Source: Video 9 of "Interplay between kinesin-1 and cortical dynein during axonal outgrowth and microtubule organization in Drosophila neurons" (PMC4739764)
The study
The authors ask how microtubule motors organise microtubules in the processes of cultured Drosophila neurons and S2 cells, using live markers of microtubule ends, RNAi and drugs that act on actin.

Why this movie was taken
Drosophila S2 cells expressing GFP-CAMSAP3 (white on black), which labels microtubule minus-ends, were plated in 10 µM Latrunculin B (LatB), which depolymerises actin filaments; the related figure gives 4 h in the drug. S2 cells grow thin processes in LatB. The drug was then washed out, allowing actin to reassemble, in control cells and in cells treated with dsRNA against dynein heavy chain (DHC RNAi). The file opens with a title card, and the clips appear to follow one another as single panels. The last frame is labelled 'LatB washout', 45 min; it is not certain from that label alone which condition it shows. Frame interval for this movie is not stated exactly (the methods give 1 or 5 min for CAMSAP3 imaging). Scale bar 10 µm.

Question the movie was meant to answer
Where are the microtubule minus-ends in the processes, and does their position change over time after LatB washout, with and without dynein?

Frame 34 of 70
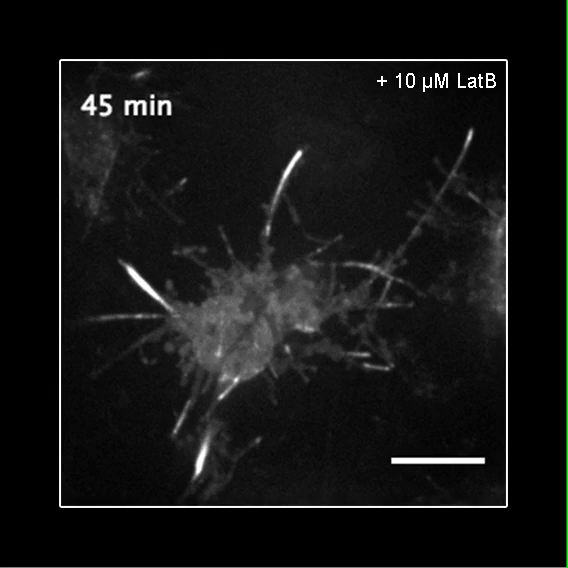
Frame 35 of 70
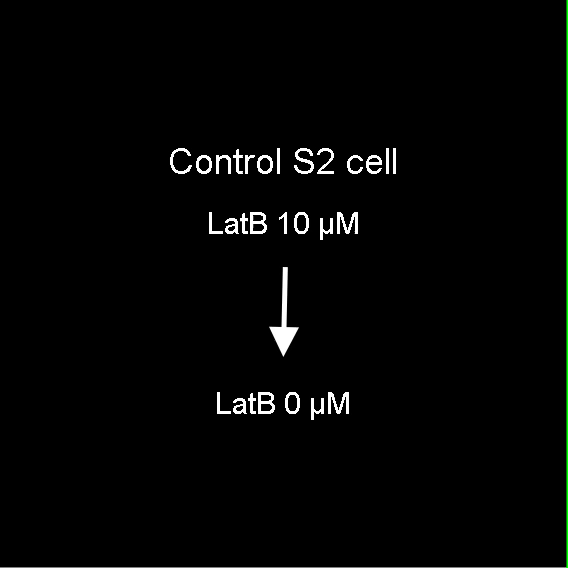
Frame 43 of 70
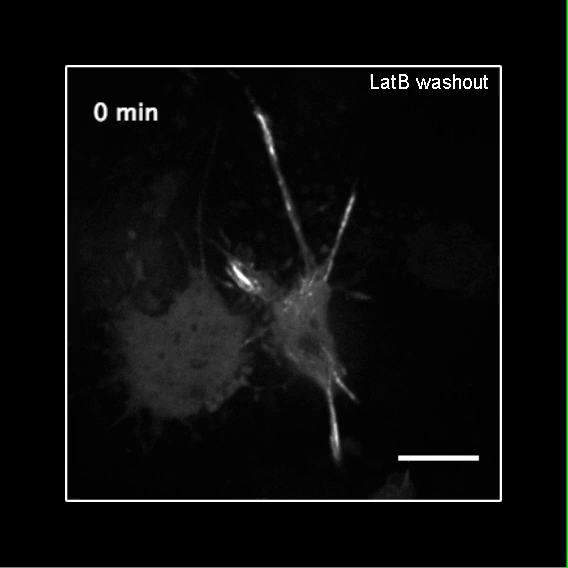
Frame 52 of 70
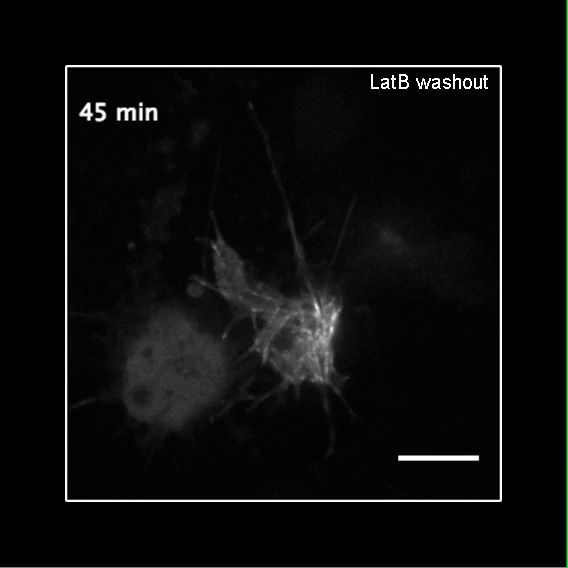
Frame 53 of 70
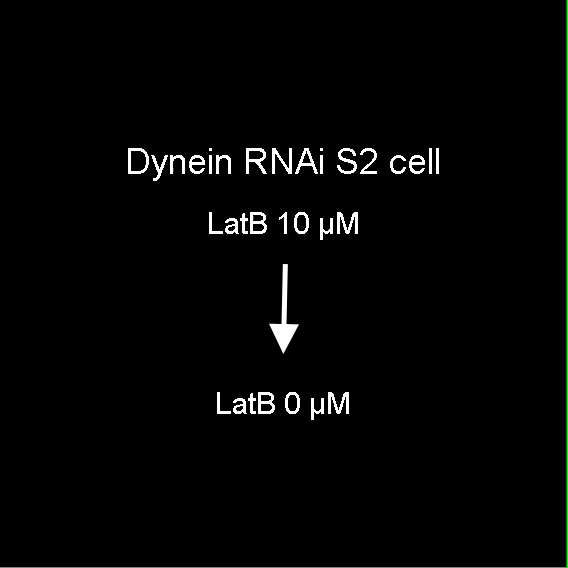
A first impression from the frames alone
Minus-ends move inward from the first 5 min interval, far more slowly than free dynein steps. Frames: the outer edge of the CAMSAP3 band lies about 20 µm from the body at 0 min, 14 at 5 min and 6 at 10 min, with no obvious lag. That is 1-2 µm/min. Established knowledge: unloaded dynein moves at tens of µm/min, whereas retrograde actin flow is commonly a few µm/min or less. Inference: something limits the speed, such as kinesin-1 opposing dynein, crosslinker drag, gradual rebuilding of the dynein anchor, or dynein holding microtubules to a cortex that itself flows inward. The notes reject simple contraction, but not coupling to actin flow.

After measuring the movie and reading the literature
Microtubule ends return slowly once actin regrows
In one cell, as actin regrew, bundled microtubule minus-ends moved from the tips of its processes towards the cell body at roughly 0.2 to 1.8 micrometres per minute, and in one other cell a similar average speed occurred with actin still disrupted, so actin flow is not always needed for it.

What limits the speed cannot be settled from these movies: there is no actin marker, no myosin or kinesin-1 test and no fast imaging after washout. What can be checked is whether the slow inward movement is real, and whether actin flow is needed.

Minus-ends marked by CAMSAP3 gather at process tips when S2 cells lack actin filaments. After washout they move home in 4 of 4 processes of the one control cell. In the longest, the outer edge lies 21.4, 16.6, 7.7 and 4.9 µm from a fixed basal point at 0, 5, 10 and 15 min: 1.0, 1.8 and 0.6 µm/min, repeated by a second measure. Others are slower: about 0.7 µm/min at first on the right, 0.24 on average at the bottom, about 0.5 on the left. Signal rises at the base as it clears distally, and the process shortens by only 3-4 µm. In one dynein-depleted cell, 8 of 8 usable processes change by 0.75 µm or less in 45 min.

Two measurements caution against over-reading. In the cell kept in LatB, bands also make inward steps of about 2 µm in 5 min, though 3 of 3 end further out. And 'no lag' is untestable: a delay of about 2 min fits equally well.

Video 10 bears on the actin-flow idea. With LatB still present, attaching dynein to the membrane moves the band inward in 1 of 1 control cell: distance from the soma falls from 24.0 to 22.4, 14.6 and 12.3 µm in 2 min steps, a mean near 2 µm/min with a burst near 4. Its dynein-depleted cell shows no clearance, and Fig 3J scores many more processes. So inward actin flow is not necessary for this speed; it may still contribute after washout. The burst also suggests that 5 min frames average runs and pauses, so comparison with free dynein is not like for like. Straightening of the process and BicD overexpression limit the comparison.

My inferred account is anchored dynein pulling a loaded, crosslinked bundle. The authors suggest crosslinking for neurons.

The paper reports the movement and its dynein dependence in Fig 3F, at two time points, without a speed. The nearest other paper, on rodent neurites, finds dynein-driven microtubule flow at 0.53 µm/min, faster with membrane dynein and slower with a myosin inhibitor. What is left as new is a set of rates from one cell: real, ordinary, and of modest interest.

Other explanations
1) Actin flow sets the speed: about 15% in the washout cell. For: speed range compatible, actin regrowing; never measured here. Against: similar or faster movement in 1 of 1 Video 10 control cell in LatB. This shows flow is not necessary, not that it is absent after washout.
2) Sampling of fast runs and pauses: about 50% as a contributor (overlaps with the best account). For: 3.9 µm/min burst at 2 min sampling, stepwise bottom process. Untested: needs seconds-scale imaging.
3) Process retraction or contraction as main cause: about 10%. For: tip retracts 3-4 µm. Against: band moves 14 µm in 10 min; dim process persists.
4) Distal loss of label, focus or bleaching as main cause: about 5%. For: total process signal falls. Against: proximal gain, stable mean intensity 13.8-15.0.
5) Spontaneous back-and-forth: about 5% as main cause. For: inward steps of about 2 µm in LatB-kept cell. Against: those reverse and end further out in 3 of 3 bands.
6) Kinesin-1 as the specific brake: cannot tell. Fig 4 of the paper draws opposing outward and inward sliding, but no test of speed.

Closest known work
Nearest: PMC9635824 (opened): dynein-driven retrograde microtubule flow in rodent neurites, 0.53 ± 0.03 µm/min; tracked also with CAMSAP3; faster when bicDN or dynein motor is recruited to the membrane; slower with dynein inhibition and with para-amino-blebbistatin. Same: slow, dynein-dependent movement towards the soma in thin processes. Differs: mammalian neurons, no LatB washout. The blebbistatin effect keeps some myosin/actin contribution open.
PMC4739764 (source, opened): same event and dynein dependence; no speed.
PMC8896832 (opened): cortical dynein moves Drosophila microtubules through ring canals at 139.7 ± 6.2 nm/s (8.4 µm/min), unaffected by myosin-II inhibition. Faster, different geometry.
PMC6037482 (opened): mitotic cortical dynein, background only.
Left as new: the washout rates in S2 processes and their spread within one cell.

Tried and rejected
Withdrawn from my first draft: the DHC RNAi figure of 0.12 µm or less, because one box contained the panel border, one the label and others cut off tips; a check replaces it (leftsm was clipped and botM empty, so both are excluded). A check boxes for RNAi and LatB-kept bottom bands were also too small and are replaced by a check. A check's RNAi values and a check's blob tracks (label text picked up) are not used. A slow-fast-slow course as a general rule was dropped. The green-channel reach in a check was swamped by background; Fig 3H was used instead. Centroids were unreliable at the base. Video 4 was viewed but not measured. No usable S2 actin-flow rate or Mazel 2014 paper was found.

